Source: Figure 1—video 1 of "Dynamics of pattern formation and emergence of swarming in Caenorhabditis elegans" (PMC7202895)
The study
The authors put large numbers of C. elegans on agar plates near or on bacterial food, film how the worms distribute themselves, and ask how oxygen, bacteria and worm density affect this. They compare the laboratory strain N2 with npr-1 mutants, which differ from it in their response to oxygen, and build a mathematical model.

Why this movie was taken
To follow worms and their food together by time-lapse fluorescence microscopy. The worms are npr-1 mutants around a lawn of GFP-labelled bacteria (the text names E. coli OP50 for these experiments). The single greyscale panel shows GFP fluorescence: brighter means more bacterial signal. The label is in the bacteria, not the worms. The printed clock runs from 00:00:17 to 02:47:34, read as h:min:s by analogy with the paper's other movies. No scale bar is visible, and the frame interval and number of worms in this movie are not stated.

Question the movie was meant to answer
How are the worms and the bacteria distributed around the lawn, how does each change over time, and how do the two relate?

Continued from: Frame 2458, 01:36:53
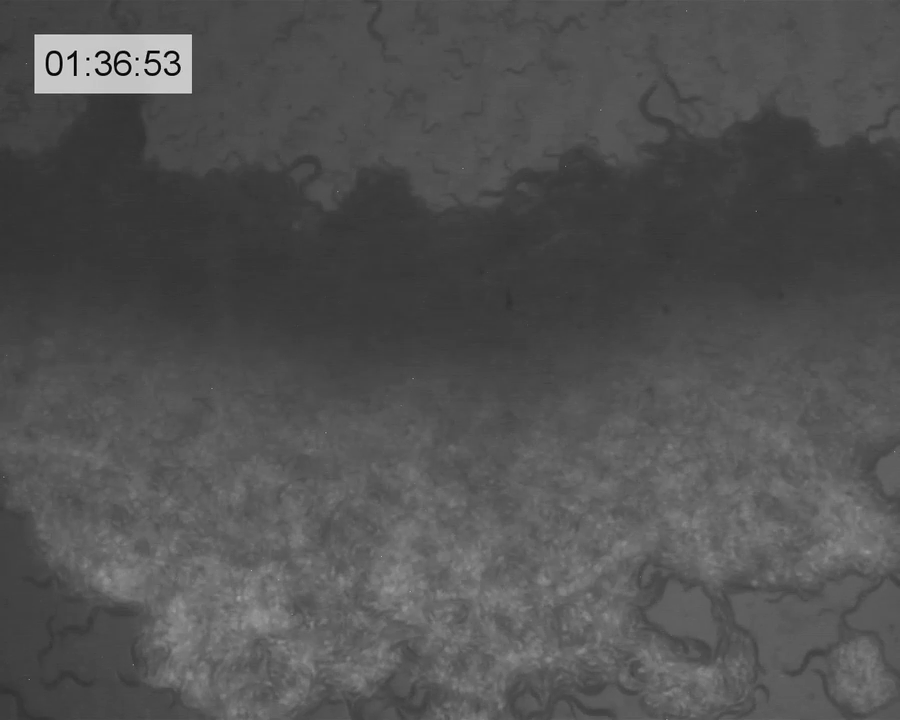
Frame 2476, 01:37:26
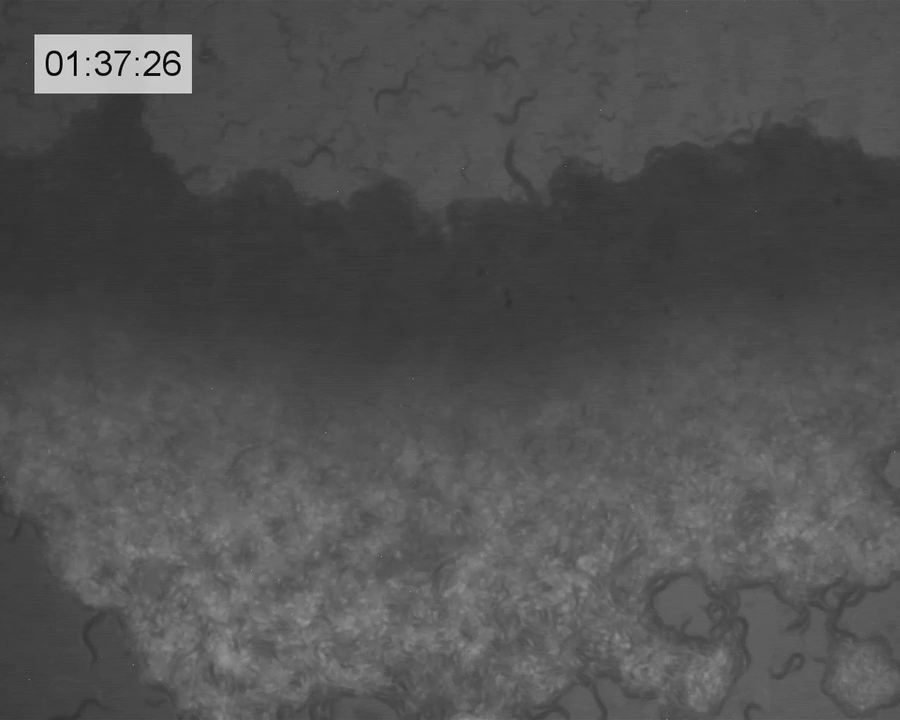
The band is closing gaps along its front and recruiting the last nearby cluster, while its depth barely changes in this half minute. Worms rim the enclosed pocket into a smaller, rounder hole as the thick strand that bordered it shortens and joins the GFP-rich mass beneath. A second pocket at the right flank also shrinks. Neither pocket holds much GFP, so contact or low oxygen, rather than food, is again the likelier reason for closure.

The lower-right satellite keeps its place, but loose worms between it and the front now form a clearer neck, probably the start of its absorption. This fits recruitment through chains of worms. GFP patches in the front break up and rearrange within about half a minute, too fast for feeding to be the main cause, so worm movement is probably mixing the bacteria.

At the rear, the lagging projection thins at its tip while its base broadens, as if worms are draining back into the band. The GFP-poor zone hardly moves.

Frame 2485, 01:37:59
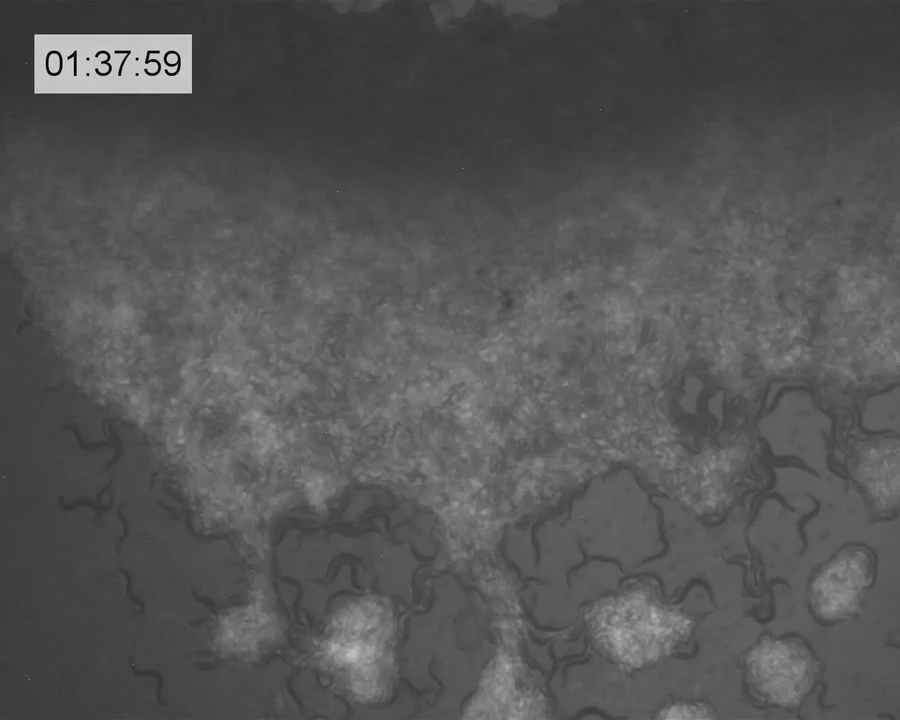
The band makes no clear advance in this half minute: its rear notch, front and clusters jump together because the plate was repositioned. The real change is in the enclosed pocket, where dark worms crowd in from the rim and leave only small openings. Bodies again enter before GFP, supporting gap closure through contact or low oxygen rather than food. The lower-right satellite still sits beyond a dark neck of worms carrying little GFP, so contact appears to come before bacterial mixing.

The newly visible ground shows two GFP-rich necks from the front to clusters ahead, the larger one broad and streaked lengthwise, as if worms travel along it with bacteria. Other clusters are compact, brighter than the band and rimmed by dark worms, probably undiluted food parcels. Along the left flank, worms roam dimmer ground without clusters, perhaps beyond the lawn edge, though uneven illumination could contribute. If so, lack of food probably limits the band's spread there.

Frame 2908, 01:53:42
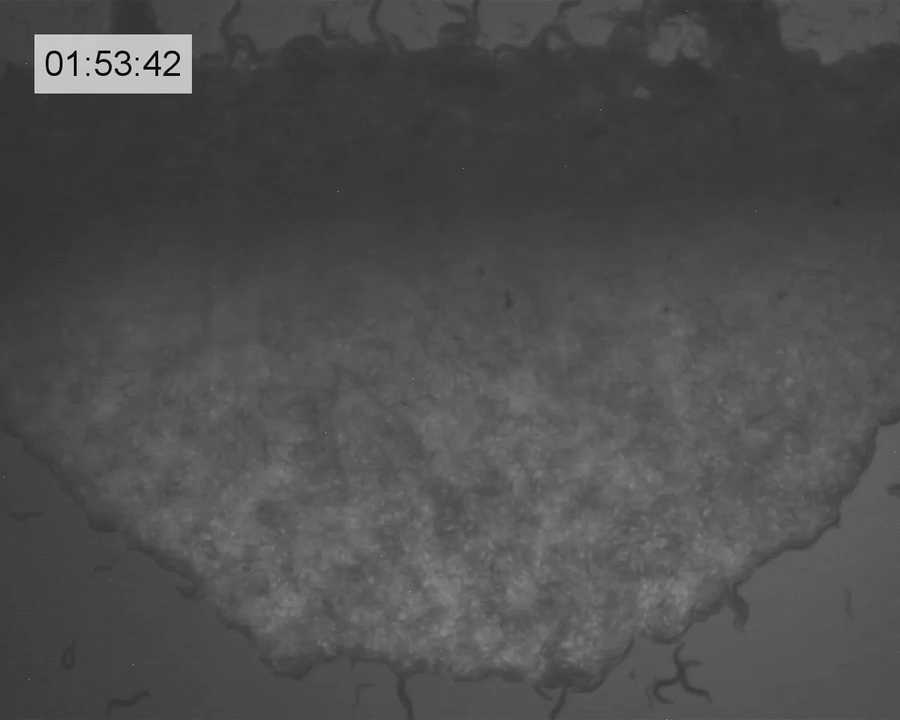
The band takes in its last visible food parcels, then slows and rounds up while still moving forward. The left cluster's neck thickens first and the bright one beside it stretches into the front by about 01:40. Right-hand clusters join from about 01:43, and the pocket they enclose closes by about 01:45. A repositioning of the plate at about 01:46 shows two last compact clusters, and these have become lobes of the front by about 01:47:30.

Worms then fill the notches between lobes, giving a smoother convex margin lined by dark bodies. The rear withdraws by about two large-worm lengths over the whole interval. From about 01:49, front and rear both creep forward at roughly half the earlier pace, partly hidden by a small plate shift at about 01:52. Food parcels ahead therefore probably speed the advance, but are not needed for it. Scattered worms and no clusters occupy the ground outside, which supports a lawn edge or exhausted lawn there.

The remaining GFP dims and evens out, consistent with mixing and feeding without resupply. Contact or locally low oxygen probably keeps the band cohesive, while stalks of worms trail from its GFP-poor rear.

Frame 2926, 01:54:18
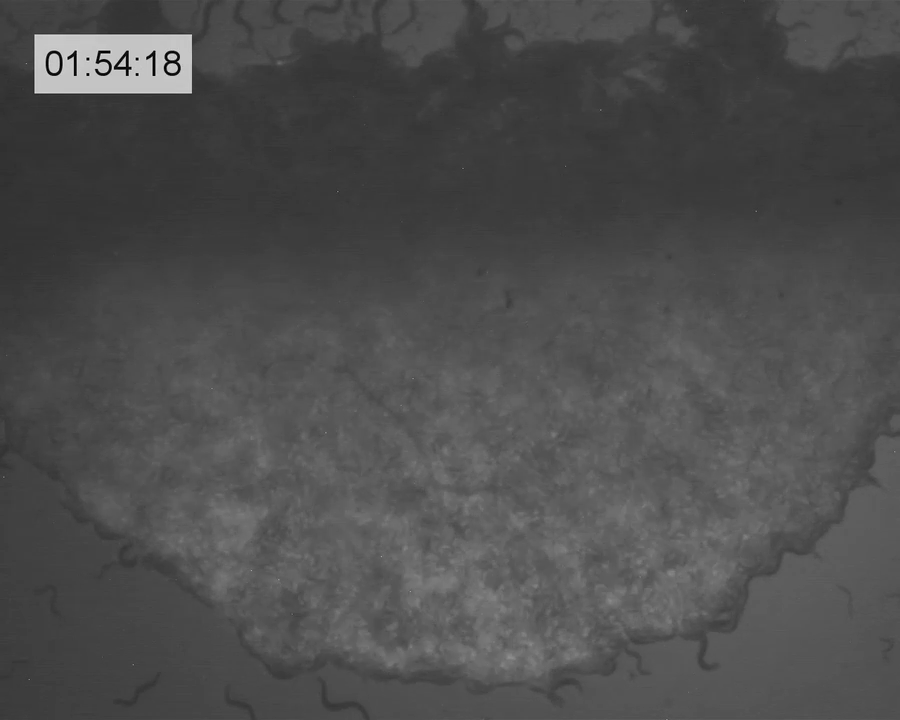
The band makes no measurable advance in this half minute, but worms keep reshaping its margin. Along the right flank, bodies fill the recess between lobes and push the outline out by less than a large-worm length, while the foremost tip hardly moves and a lobe beside it draws in slightly. The newly filled edge has a thicker, GFP-poor rim, so it is probably built by worms holding little food and kept together by contact or low oxygen rather than by bacteria.

At the rear, dark bodies close over the pale patch beside the thick stalk, leaving a few streaks. It was probably an open gap or a thin layer of worms, and its closure again keeps the mass compact despite little food. Outside the front, a star of touching worms has come apart by the end of the half minute, so small contacts remain transient where a large mass persists.

Inside, GFP patches shift without clear overall loss, which points to mixing; half a minute is too short to show consumption.

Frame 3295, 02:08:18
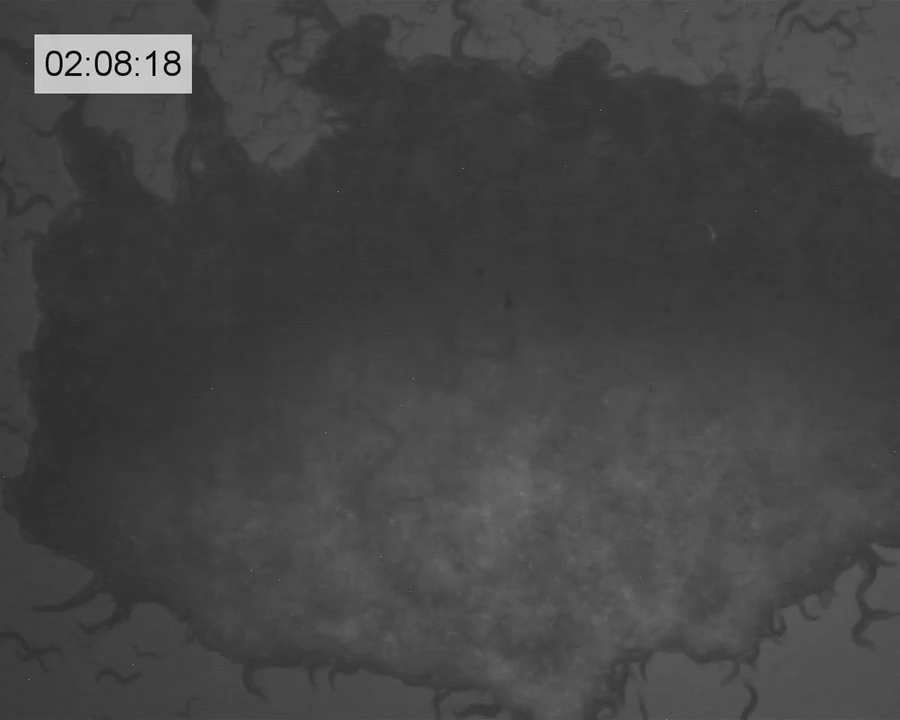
The mass is still travelling forward while it runs down its remaining food. The plate was moved three times to keep it in view; allowing for that, its front advances by about two large-worm lengths and its rear by about one and a half, close to the pace kept up before the last clusters were absorbed. No cluster lies ahead, so movement no longer needs new parcels. The worms carry bacteria with them, GFP-rich in front and GFP-poor behind, and this internal gradient could still set the direction; simple persistence of the crowd is another possibility.

The GFP-poor zone deepens by about a fifth, and GFP fades even along the front, leaving the strongest signal in a muted central patch and lobe. The ground outside stays almost equally bright, so worms are probably eating bacteria without resupply. Earlier recruitment at the front had probably slowed this deepening.

The rear corners withdraw more than the middle, the left end rounds into view, and the once blunt front narrows to a tip by about 02:01. GFP-poor worms form much of the margin, so contact or low oxygen still probably holds them together. More bodies protrude from the front by the end, perhaps searching or beginning to leave, while stalks of worms still trail behind.

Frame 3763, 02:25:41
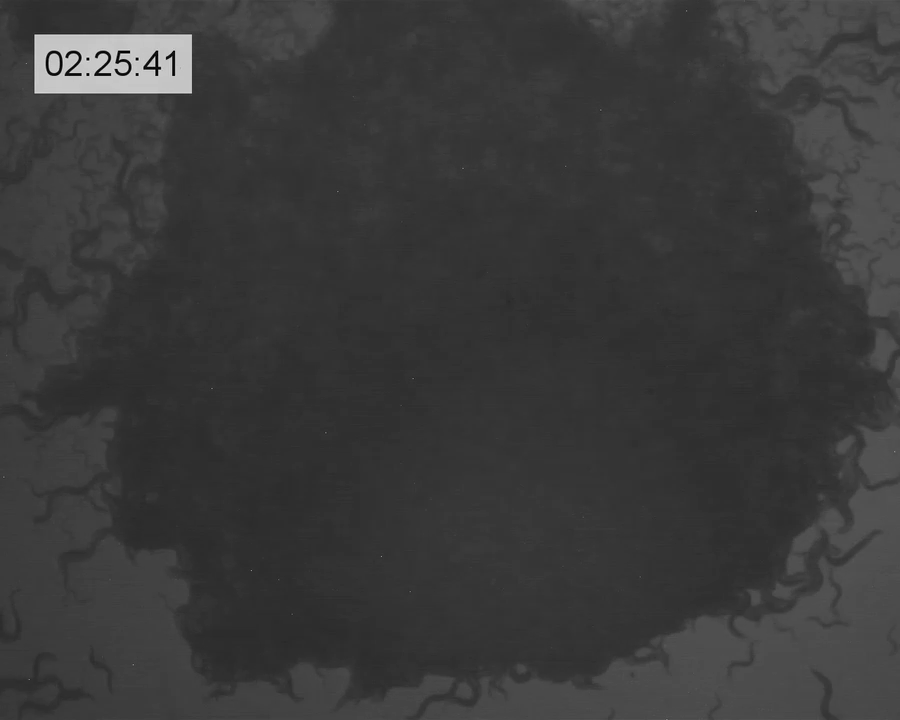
The mass has now used up nearly all its detectable food, yet it keeps moving. GFP retreats from the flanks into a patch near the front and loses its mottling by about 02:16. From 02:22:52 to the end only a faint glow remains there. Bare agar dims by less than a tenth, so the fading is probably mostly real consumption rather than illumination.

The worms keep their direction. The plate was moved repeatedly to follow them; allowing for this, the front advances by two and a half to three large-worm lengths over ground without visible food, somewhat faster than before. The rear corners withdraw too, leaving lobes and stalks trailing, while the middle of the rear reaches beyond the view. The flanks draw in and the front tip blunts, so the mass becomes narrower. The last bacteria lie toward the leading side, so a weak food gradient may still steer the group. In other work, moving npr-1 clusters likewise persist until food is completely depleted (PMC6522220).

The worms still hold together with very little GFP, supporting contact or low oxygen as the cohesive factor. However, the margin becomes ragged, and many more large worms crawl beside the flanks by the end, probably early dispersal as hunger grows.

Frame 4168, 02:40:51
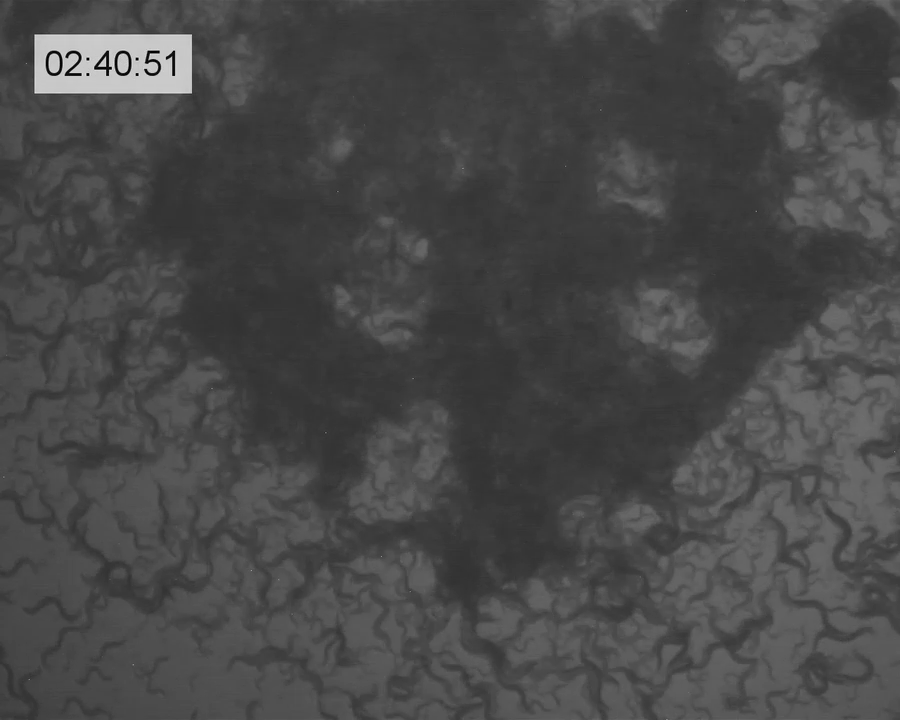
The mass loses first its last visible food, then its direction, then its unity. A faint GFP patch near the front disappears by about 02:29. Allowing for two plate moves, the front still advances by about one and a half to two large-worm lengths until about 02:31, then stops and recedes by more than one. This order fits an internal food gradient having steered the group, though a short persistence of movement could contribute.

Break-up comes from inside as well as from the margin. The worms stay densely packed until about 02:31, while the outline narrows and pale spots begin to appear. The front notches by about 02:35 and true gaps are open by 02:38. The whole picture brightens by about a fifth just after 02:36, which exaggerates these gaps, but they match the agar and show individual bodies, so they are thinning layers of worms rather than returning GFP. Outside, large and small worms now spread across formerly open ground.

Earlier, worms closed food-poor pockets while the band still held bacteria; now gaps open and widen, within about ten minutes of the last visible GFP. Falling satiety probably raises roaming, and thinning could also let oxygen in and reinforce departure, though neither was measured. Dispersal is incomplete: dark strands persist, and a compact, GFP-poor clump lies beside the rear.

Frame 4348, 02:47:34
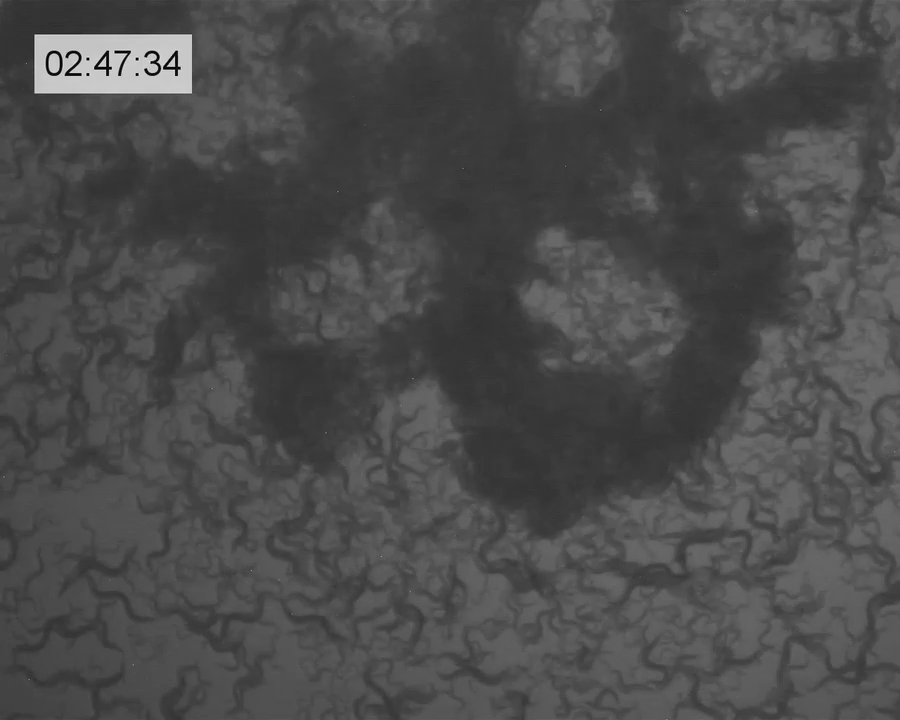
The worms are turning the mass into an open network of dense strands around sparsely occupied gaps, rather than thinning it evenly. The main left and right gaps widen, with most growth after about 02:44, and recesses cut in from the rear and flanks. The front's left lobe is left on narrow connections. Individual bodies in the gaps show that worms there have loosened, while the strands stay opaque and still low in GFP.

Loss of cohesion is not one-way: the smaller gap on the rear side of the right-hand one shrinks to a speck by the end. Cohesion therefore does not simply end with food, since worms still pack and refill gaps nearly 20 min after the last visible GFP. Contact and self-made low oxygen probably sustain the strands, while hunger-driven roaming pulls worms out, giving coexisting dense and sparse states. The movie ends with dispersal unfinished, so the strands' final fate is unknown.

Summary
*npr-1* worms, their bacterial food and probably oxygen form a feedback system. Worms gather and eat bacteria, while crowded worms and bacteria probably create the low oxygen these mutants prefer; oxygen was not measured. At 00:00:17, worm masses flank a patchy lawn, and the brightest GFP lies in compact worm clusters. By about 00:20 the large masses fuse into a band. It then travels like a wave, its rear giving up about one large-worm length every seven to eight minutes: worms at the front absorb clusters, mixing spreads their bacteria within minutes, feeding depletes them, and worms vacate the GFP-poor rear. The last clusters join by about 01:47:30. The mass slows briefly, but the plate had to be moved repeatedly to follow it: its front goes on for another six to seven large-worm lengths over ground without clusters, until about 02:31. GFP fades meanwhile and its last faint patch is gone by about 02:29. The front then recedes, and gaps are open by 02:38. At 02:47:34 dense strands still surround sparse gaps. Hunger probably drives the dispersal.

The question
The movie answers this partly: clearly for distribution and sequence, less so for cause. Bacteria start as a patchy lawn plus bright parcels coinciding with worm clusters (00:00:17). Lawn between clusters fades, leaving most signal with grouped worms (01:25:38). The band carries a front-to-rear gradient, GFP-rich ahead and GFP-poor behind, with only scattered worms on vacated ground (00:57:02). Worms therefore concentrate bacteria as well as deplete them. The group moves toward the GFP-rich side of this gradient, even without food parcels ahead, and reverses only after the gradient is gone (02:31). Then worms spread across the agar (02:47:34). GFP cannot separate gut from external bacteria, thickness affects brightness, images are about half a minute apart, and this movie has no N2 comparison or oxygen measurement. In the paper's N2 movie, a similar GFP-graded mass forms and later gives way to scattered worms.

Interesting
1. Worms bring bacteria together: a faint lawn remnant and a loose string of worms became compact, bright clusters before about 00:45 as nearby lawn faded. In the paper's single-worm movie on GFP-labelled OP50, one worm leaves a bright line of bacteria beside a dark cleared trench, so each body probably gathers food from its surroundings. I am fairly confident of the concentration, less of how lines become clusters. Test: image labelled worms and bacteria in three dimensions, using feeding-defective worms or fluorescent beads.

2. Worms closed food-poor pockets around 00:57 and 01:38, and one small gap shrank even after food was gone. Contact or low oxygen may drive closure; passive spreading is possible. In the paper's cover-glass movie, worms under the glass, cut off from air above, loosen and gather at its edge, which supports a role for oxygen. Closure is clear, its cause uncertain. Test: map oxygen, then repeat at about 7% oxygen and with *gcy-35* mutants, defective in oxygen sensing.

3. The mass travelled about 45 min after absorbing its last parcel, and lost direction within minutes of its last GFP. The gradient it carries may steer it; persistence of the crowd is the alternative. In other work, *npr-1* clusters also move until food is completely depleted (PMC6522220). The order of events is fairly certain, although GFP may miss residual food. Test: add bacteria behind or beside the mass late on and see whether it turns, and track individuals during break-up.

